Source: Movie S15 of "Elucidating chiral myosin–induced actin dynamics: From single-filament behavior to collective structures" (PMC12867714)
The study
The authors use a cell-free motility assay with purified proteins. The motor domain of a fast plant myosin XI (from the alga Chara corallina) is fixed on a coverslip and moves actin filaments when ATP is added. They study single-filament motion and what filaments do together when crowded.

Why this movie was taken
It tests methylcellulose (MC), a crowding agent that bundles actin by depletion and makes the solution more viscous. After an opening title card, three panels show 0.25% (left), 0.5% (centre) and 1.0% MC (right). Initial actin was 2.4 µM; filaments bound without ATP, unbound ones were washed away, then ATP was infused. White is fluorescently labelled actin, a small fraction of the total; myosin and most actin are not visible. The authors call the ring-shaped assemblies actin chiral rings (ACRs). Playback is 10× speed; scale bar 10 µm. Each panel carries its own clock, and the readings differ between panels, so they are not a shared time after ATP.

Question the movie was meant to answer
Does the amount of methylcellulose affect the actin assemblies and their behaviour over time, and if so how?

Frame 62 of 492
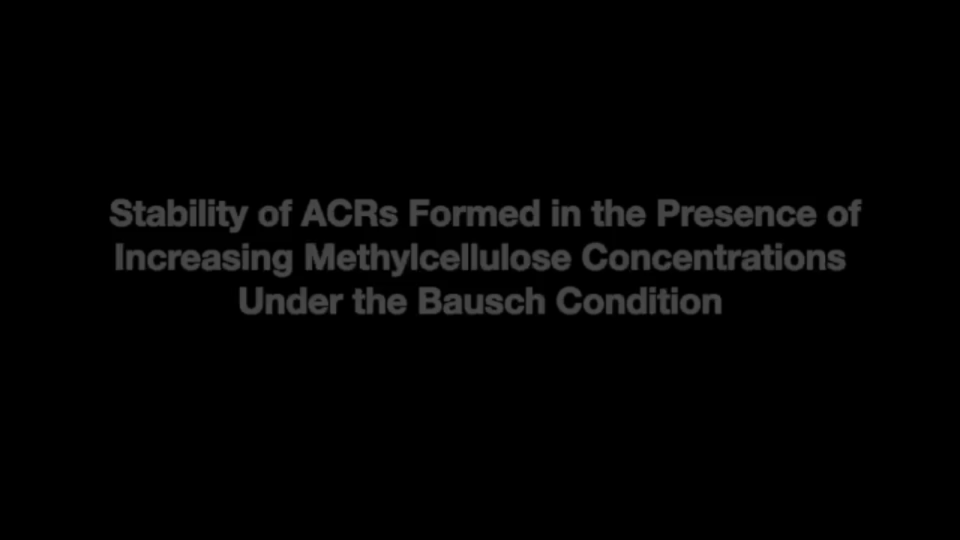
The system is a minimal actin-myosin machine. Motor domains of Chara myosin XI, fixed to the glass, hydrolyse ATP, and each stroke pushes a bound actin filament along, pointed end leading. In the alga, the same motor, anchored on organelles, moves along fixed actin cables and drives very fast cytoplasmic streaming; here the geometry is inverted and the filaments move. Without ATP the heads hold actin in rigor, so the starting filament layer is stationary; ATP releases it into gliding. At high density, filaments collide, align and can travel collectively, and a consistent bias in their turning could close such streams into the rings called ACRs.

Methylcellulose should act in two ways. Depletion presses filaments together and toward the surface, favouring bundles without specific crosslinkers, while viscosity damps sideways fluctuations and detachment. In plain actin solutions bundles appear above about 0.2% methylcellulose [PMC2443286], so all three concentrations here could bundle filaments. More of it could stabilise rings, or instead tie actin up in bundles that are too stiff or too entangled to join them. Which effect dominates is what the three concentrations should reveal.

No actin is visible yet: this frame holds only the title card, which names ring stability as the readout and "the Bausch condition", probably a dense-filament protocol from earlier work. The state of the filaments therefore remains unknown.

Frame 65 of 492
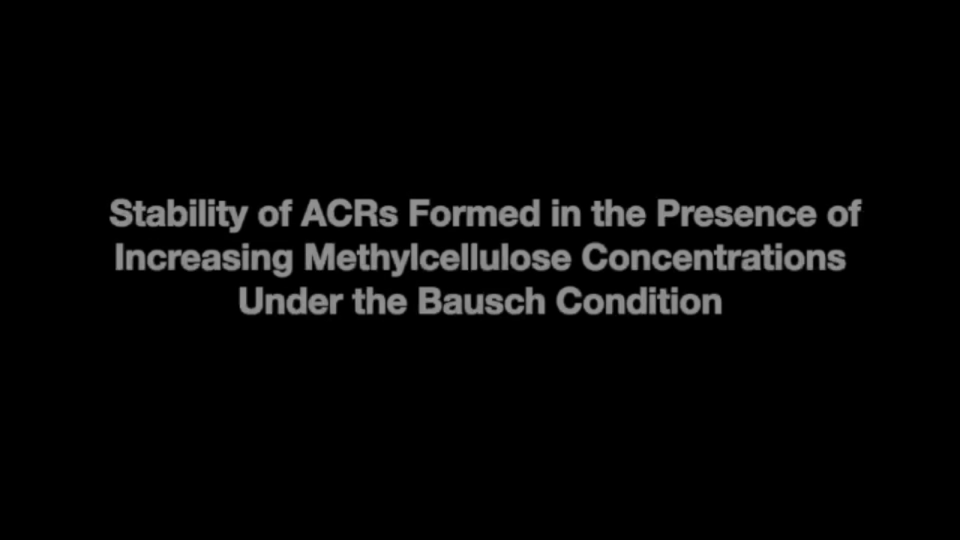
The actin-myosin system has not come into view: these frames hold only the title card, still brightening, so they say nothing yet about filament motion or bundling.

The wording does sharpen what to look for. The rings are described as formed in the presence of methylcellulose, so the polymer probably acts while filaments are aligning and closing into rings, as well as on finished rings. A difference between panels could therefore arise at assembly, through how readily filaments bundle and bend, or later, through how well a ring keeps its filaments against the myosin forces driving them along. Telling these apart will require following individual rings over time, using each panel's own clock.

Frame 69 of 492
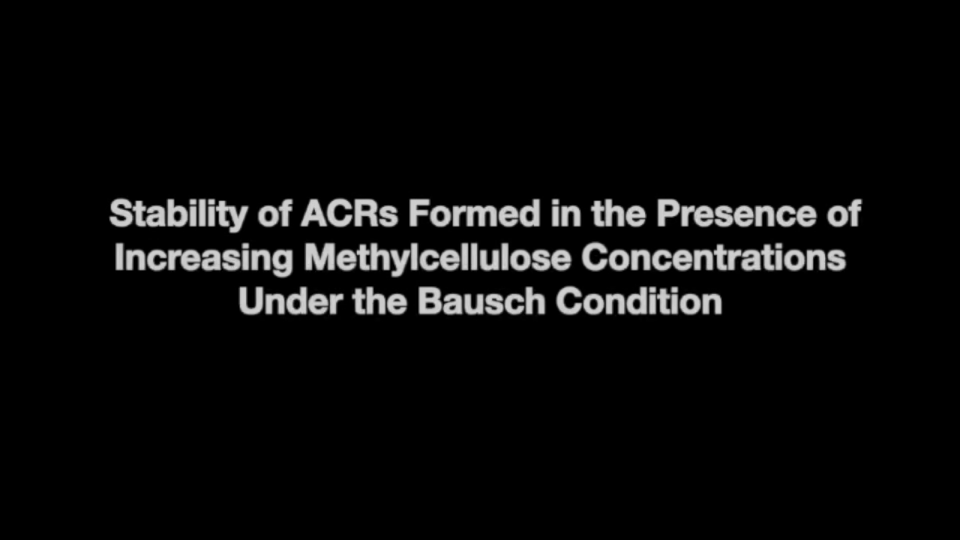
The actin-myosin system is still out of view: only the title card is on screen, still brightening, so these frames say nothing about filament motion, bundling or ring stability at any methylcellulose concentration.

One point is worth setting up before actin appears. Because only a small fraction of the actin is labelled, and a stable ring may keep its outline while its filaments circulate within it, an unchanged outline would not mean stalled motors. Rotation would have to be read from uneven labelling travelling around the ring. A ring could also persist either because the same filaments stay bundled or because lost filaments are replaced by others gliding in. Depletion by methylcellulose would probably favour the first by holding neighbours together; the second would depend on how many free filaments remain around the rings.

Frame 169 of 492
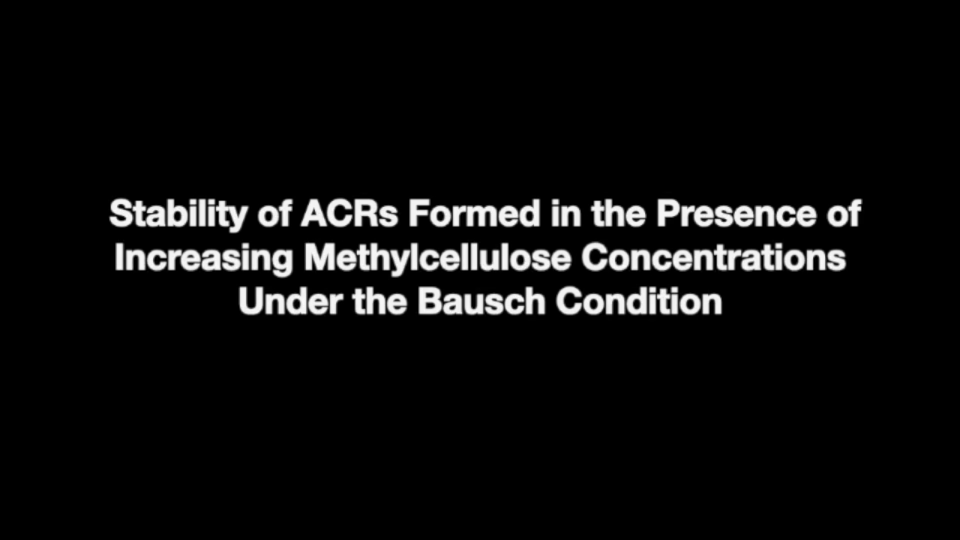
The actin-myosin system remains out of sight: the title card stayed up throughout and has only now begun to dim, so nothing can yet be said about filament gliding, bundling or ring stability at any methylcellulose concentration.

One constraint from the protocol bears on my last note. Because unbound filaments were washed away before ATP, each panel should start with a roughly fixed stock of surface-bound actin. Any filaments that replace losses from a ring would then have to come mainly from that surface layer, and filaments that detach and diffuse away would shrink the stock. Methylcellulose, by keeping filaments near the myosin, would probably slow this loss. If so, weak retention should show as falling actin signal across the whole panel, whereas rings that merely come apart should leave their filaments gliding nearby.

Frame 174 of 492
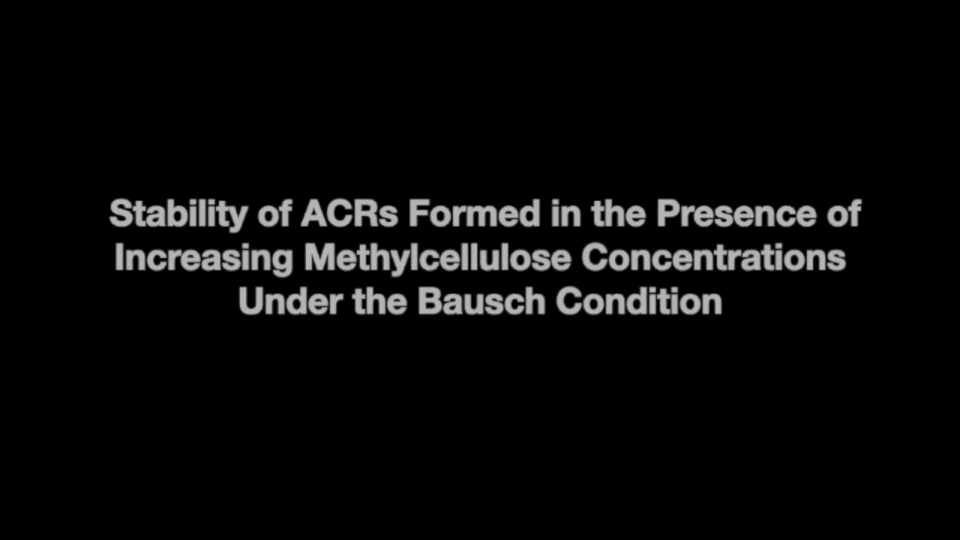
The actin-myosin system is still hidden behind the title card, which only continues to dim, so this interval adds no evidence about gliding, bundling or ring stability at any methylcellulose concentration.

One caution is worth carrying into the first view of actin. Each panel runs on its own clock, so the panels may open at different stages after ATP release. If rings are already present in one panel and absent in another, that alone would not show that methylcellulose controls whether they form; the filaments may simply have had longer to collide, align and close up. The safer comparison is what each population does from its own starting point: whether a given ring keeps its outline, drifts, changes size or opens, and how many seconds on that panel's clock this takes.

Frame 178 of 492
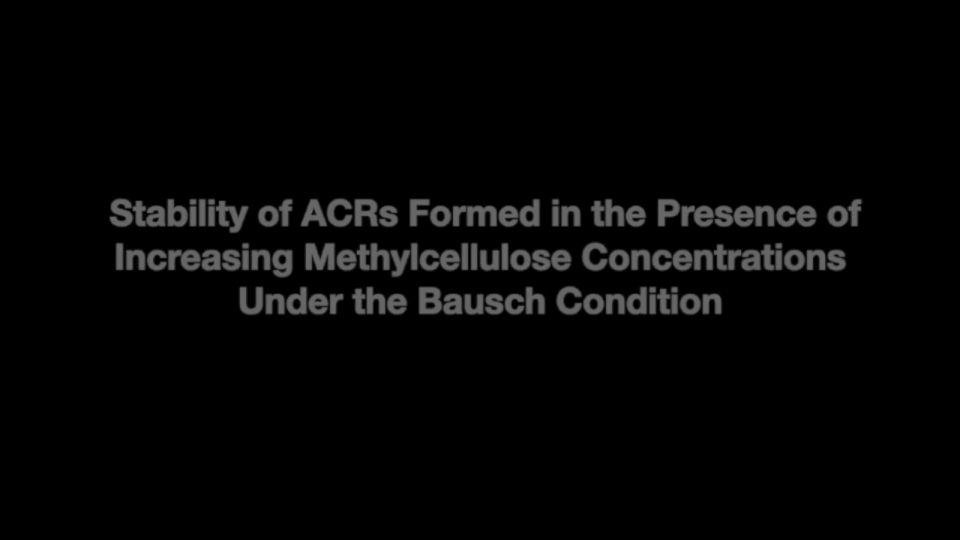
The actin-myosin system is still out of view, as the title card only dims further, so these frames say nothing about how filaments or rings behave at any methylcellulose concentration.

One point may help separate methylcellulose's two roles once actin appears. Viscous drag on a gliding filament is usually small compared with the force of many myosin heads, so extra viscosity would probably slow gliding less than it restrains the filament's free ends and sideways wandering. Depletion, in contrast, should gather filaments into bundles, although in plain actin solutions more methylcellulose made bundles more numerous rather than thicker [PMC2443286]. If ring stability differs while filaments travel at similar speeds, cohesion and confinement would be the likelier cause; a clear slowing would point to drag or to friction between bundled filaments.

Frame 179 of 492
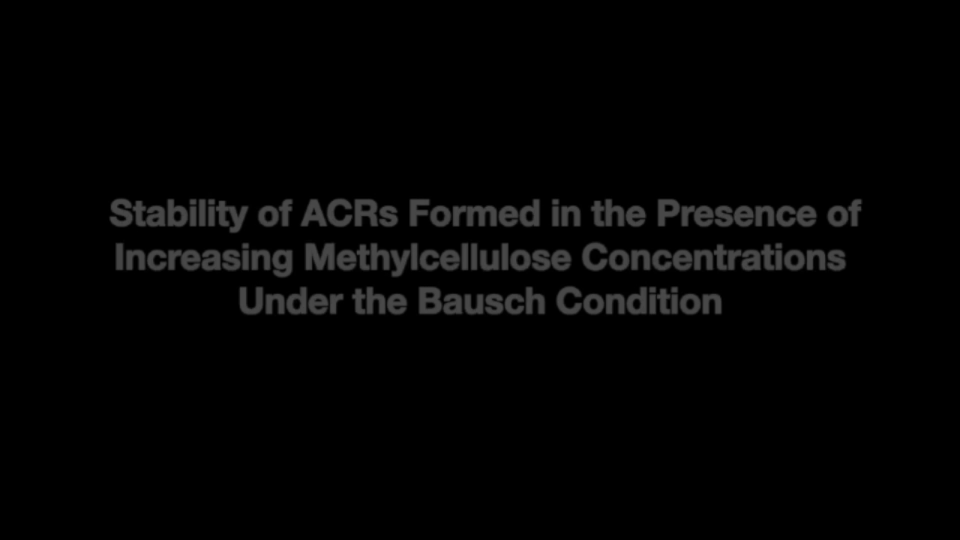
The actin-myosin system is still not on screen; the title card has only dimmed a little more, so this step adds nothing about gliding, bundling or ring stability at any methylcellulose concentration, and the expectations set out earlier remain untested.

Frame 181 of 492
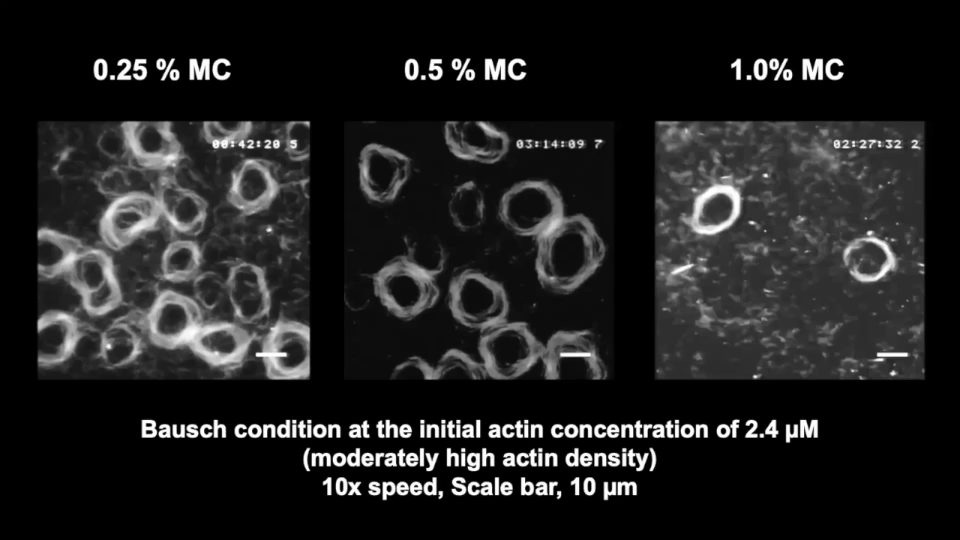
Actin has already assembled into rings at all three methylcellulose concentrations, so ring closure happened before this view, and one still moment cannot show whether myosin is circulating the filaments. The rings measure roughly 10-20 µm across between the middles of their walls, and the largest reach about 26 µm at their outer edges, far wider than a single filament is thick, so each must hold many filaments bent along a shared curve.

How the actin is organised differs. At 0.25%, crowded rings made of loose, layered strands touch their neighbours, where filaments could pass between them, and a faint mesh lies around them. At 0.5%, nearly all visible actin is in broad, frayed rings, leaving few free filaments to replace losses. At 1.0%, only two compact, narrow-walled rings sit among many short filaments or small bundles. Stronger depletion might tighten those walls or tie actin up in bundles outside rings, while viscosity or entanglement may limit recruitment; alternatively, the scattered actin may be debris from earlier rings. Unmatched clocks and single fields leave this open.

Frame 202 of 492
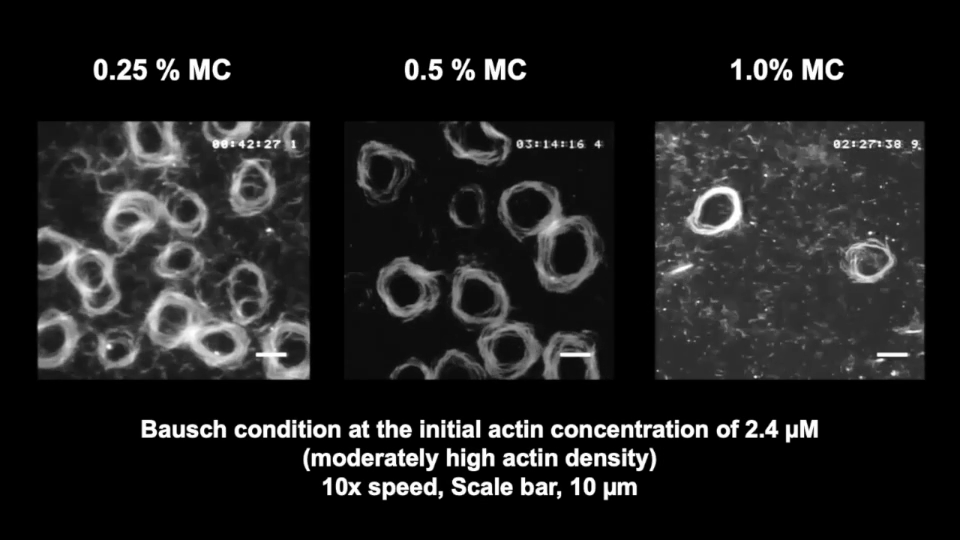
Myosin is driving the actin round and round while most rings hold their positions. Over about 6.6 s on each clock, the bright and dark patches in the walls travel clockwise in every ring that could be measured. They move at about 3 µm/s at 0.25% and 1.0% and 3.7 µm/s at 0.5%, so extra methylcellulose has not stalled the motors. Each image blends about a second of motion, so these are pattern speeds and probably lower limits for single filaments.

Ring remodelling is strongest at 0.25%. A faint loop beside the elongated ring is lost within about 4 s, while that ring develops a small loop at one end. The small central ring flattens, and strands cross another ring's lumen. Weak depletion probably lets filaments leave one curved path and join another, though crowding could also cause this.

At 0.5%, rings largely keep their outlines while their frayed walls reorganise. At 1.0%, both rings persist, one with looser strands. Most scattered filaments change place around them, so they are mobile rather than inert debris, though a bright bundle stays put, perhaps stuck. High methylcellulose has therefore not stopped movement, but longer tracking is needed to judge stability.

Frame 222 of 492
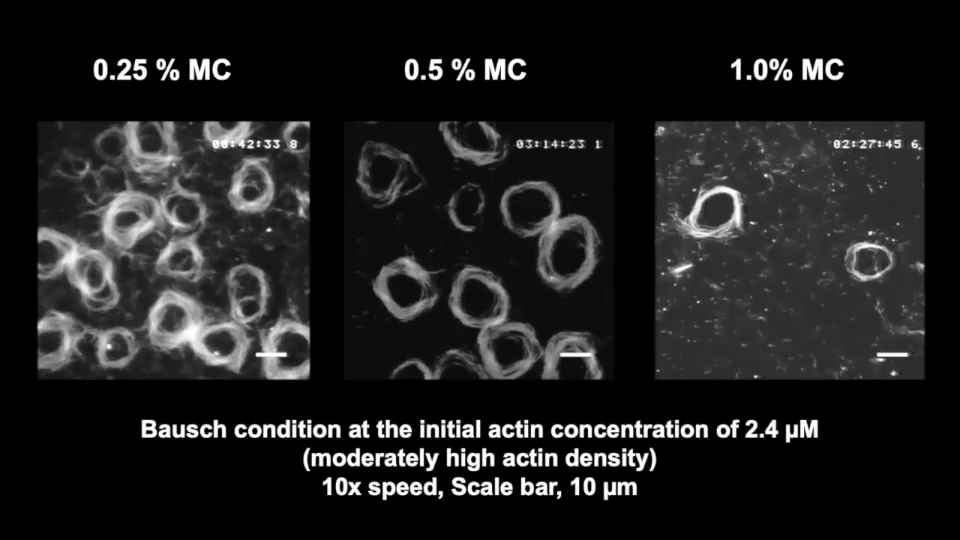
Myosin keeps the rings turning clockwise and remodelling at all three concentrations over another 6.7 s, yet the main rings survive, so a persistent ring is a dynamic assembly rather than a frozen bundle. At 0.25%, the small loop within the elongated ring opens into a strand that crosses the lumen progressively farther from that end, and the flattened central ring becomes broader and more angular. A faint loop also becomes clear beside a large ring, probably as filaments stray onto new curved paths.

At 0.5%, the broad rings stay put, but one pushes out a pointed corner of strands and the thinnest shows gaps in its wall, which may reflect too few filaments to keep it continuous.

At 1.0%, one ring gains loose strands outside its wall while the other sheds its frayed edge and most of its inner strands. A bright clump at the edge of the field splays into thin, curved strands within about 5 s, so myosin can pull bundled actin apart here. The scattered filaments look sparser afterwards, but that change comes within about a second across the whole field, rings included, so it probably reflects focus or brightness rather than filaments leaving. Even strong depletion does not lock filaments into place.

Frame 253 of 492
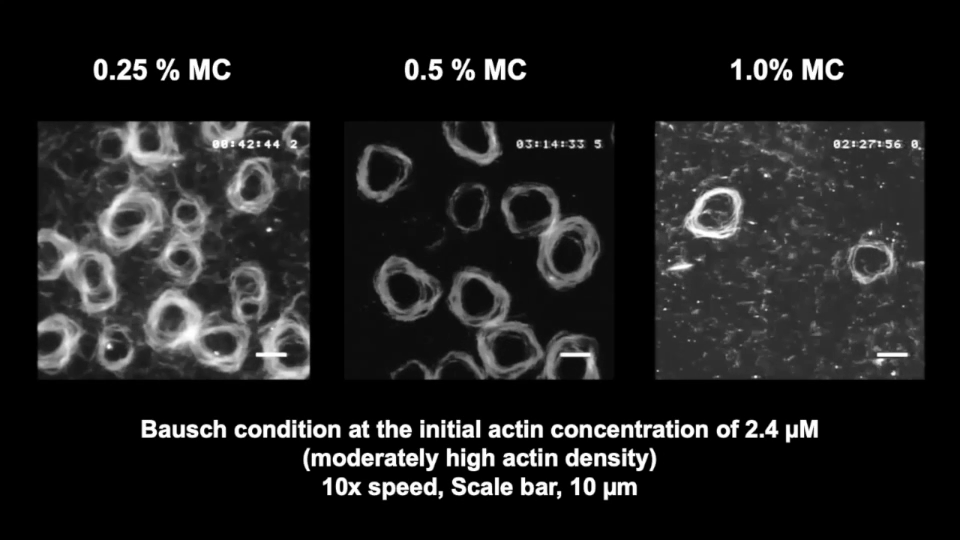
Myosin-driven strands keep leaving and rejoining their rings over another 10.4 s, but the main rings keep a closed outline. At 0.25%, the strand crossing the elongated ring again closes off a small loop at one end, and the ring then narrows at that junction into a figure-of-eight. Filaments probably take a tighter turn there, splitting one circuit into two. A neighbouring small ring contracts and its lumen narrows, while the angular central ring rounds up again.

At 0.5%, the pointed ring draws in its corner within about 5 s and stays compact, and the sparse, thin ring persists. Cohesion probably helps return stray strands to the wall, without stopping rearrangement.

At 1.0%, the smaller ring frays and briefly extends a strand, then regains a loose outline; strands appear inside the larger one. The smaller ring is also somewhat dimmer than at the start of this interval, so it may be slowly losing filaments. Scattered filaments stay mobile, and their number shows only a slight late rise; they have not built a new ring.

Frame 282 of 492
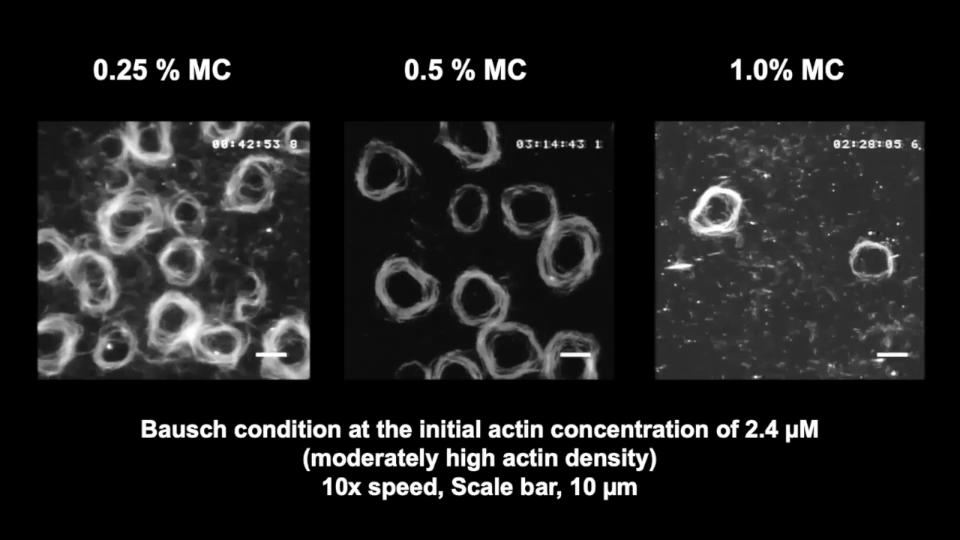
At 0.25% methylcellulose, one ring is now failing: the elongated ring that pinched into a figure-of-eight loses actin from one side of its larger loop over about 9.6 s, leaving a thin, roughly S-shaped strand. Filaments are leaving faster than they are replaced, probably because splitting one circuit in two leaves too few for each wall. Its bends also curve in opposite senses, which would work against the clockwise turning shared by the rings. Nearby, the central ring rounds up around a wider lumen, and a curved strand links a large ring to a faint loop, a possible route for exchange.

At 0.5%, all the main rings persist, with one peeling a strand from its wall.

At 1.0%, the smaller ring tightens, and a short, bright bundle about 5 µm long then glides up to it from outside and plunges into its wall end-on. Bundled actin can thus move as a unit and meet a ring, rather than only lying between rings. Strands crossing the larger ring rearrange beneath a lasting outline. The contrast fits weaker cohesion at low methylcellulose, but crowding differs too, and this is one ring.

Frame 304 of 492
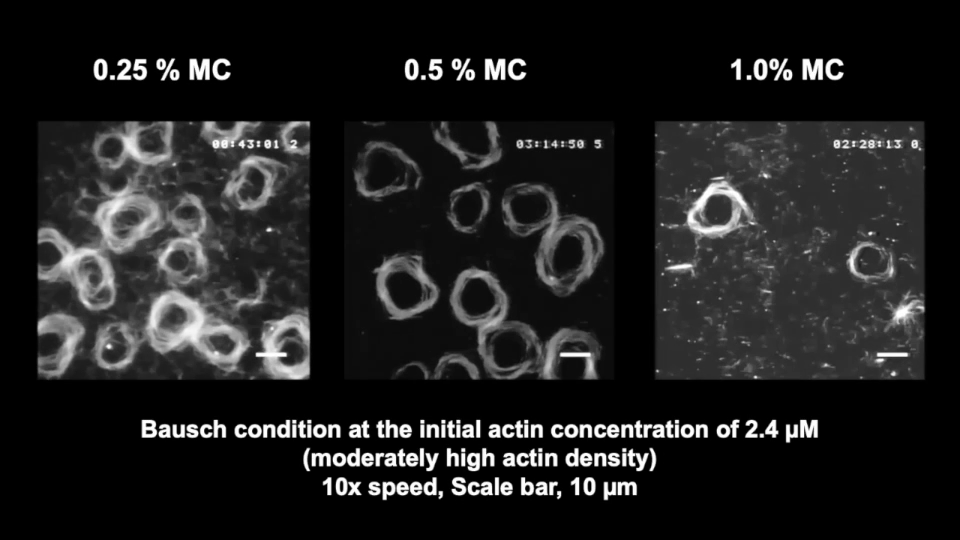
The failing ring at 0.25% methylcellulose is now only a remnant. Over about 7.4 s its S-shaped strand thins and branches but stays visible against the surrounding mesh. Myosin is probably carrying its filaments apart rather than releasing them all, leaving actin that other rings could recruit. Nearby, the small faint loop beside a large ring continues to brighten into a more continuous ring, still joined to its neighbour at a dense junction. This suggests filaments transfer from one circuit to another, so loss and growth coexist here.

At 0.5%, the main rings keep their positions and outlines while strands fray and shift, with no comparable collapse.

At 1.0%, the bundle that struck the smaller ring passes through its wall within about 2 s, and a strand then curls clockwise into the lumen while the ring stays closed. The larger ring becomes triangular with strands splaying from its corners. Beside the smaller ring, a diffuse haze of actin condenses into a bright, spiky cluster within about 5 s. An aggregate settling onto the glass and being pulled outward by myosin is the likelier explanation, though jammed gliding filaments remain possible. Either way, actin can gather here without forming a ring.

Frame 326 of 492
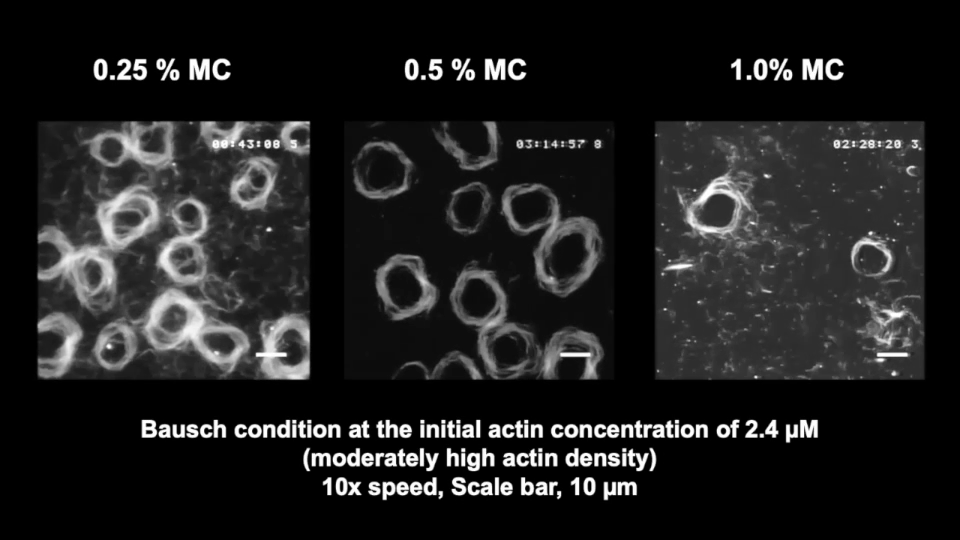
Myosin is pulling apart the actin cluster at 1.0% methylcellulose. Over about 7.3 s its spikes lengthen and curve, then its dense centre breaks into a loose tangle. This favours a clump being unravelled by motors beneath it over a lasting jam. The smaller ring opens into a C-shape; the gap moves clockwise from its side to its far edge and then closes, with hardly any gain in total fluorescence, so filaments already on the path probably spread round to fill it. A gap in the wall need not mean failure. Near the field edge a short, bright bundle curls into a C only about 4 µm across, so a small bundle can bend far more tightly than a ring. The larger ring loses its triangular shape as strands splay from one side.

At 0.5%, all the main rings persist; one with loose strands becomes rounder, and another is indented on one side.

At 0.25%, the failed ring's remnant now fades into thin filaments outlining a faint loop, too weak to call a new ring. A small ring nearby becomes rounder and more continuous, while strands divide another ring's lumen, the arrangement that preceded the earlier failure. Remodelling therefore includes both repair and breakdown.

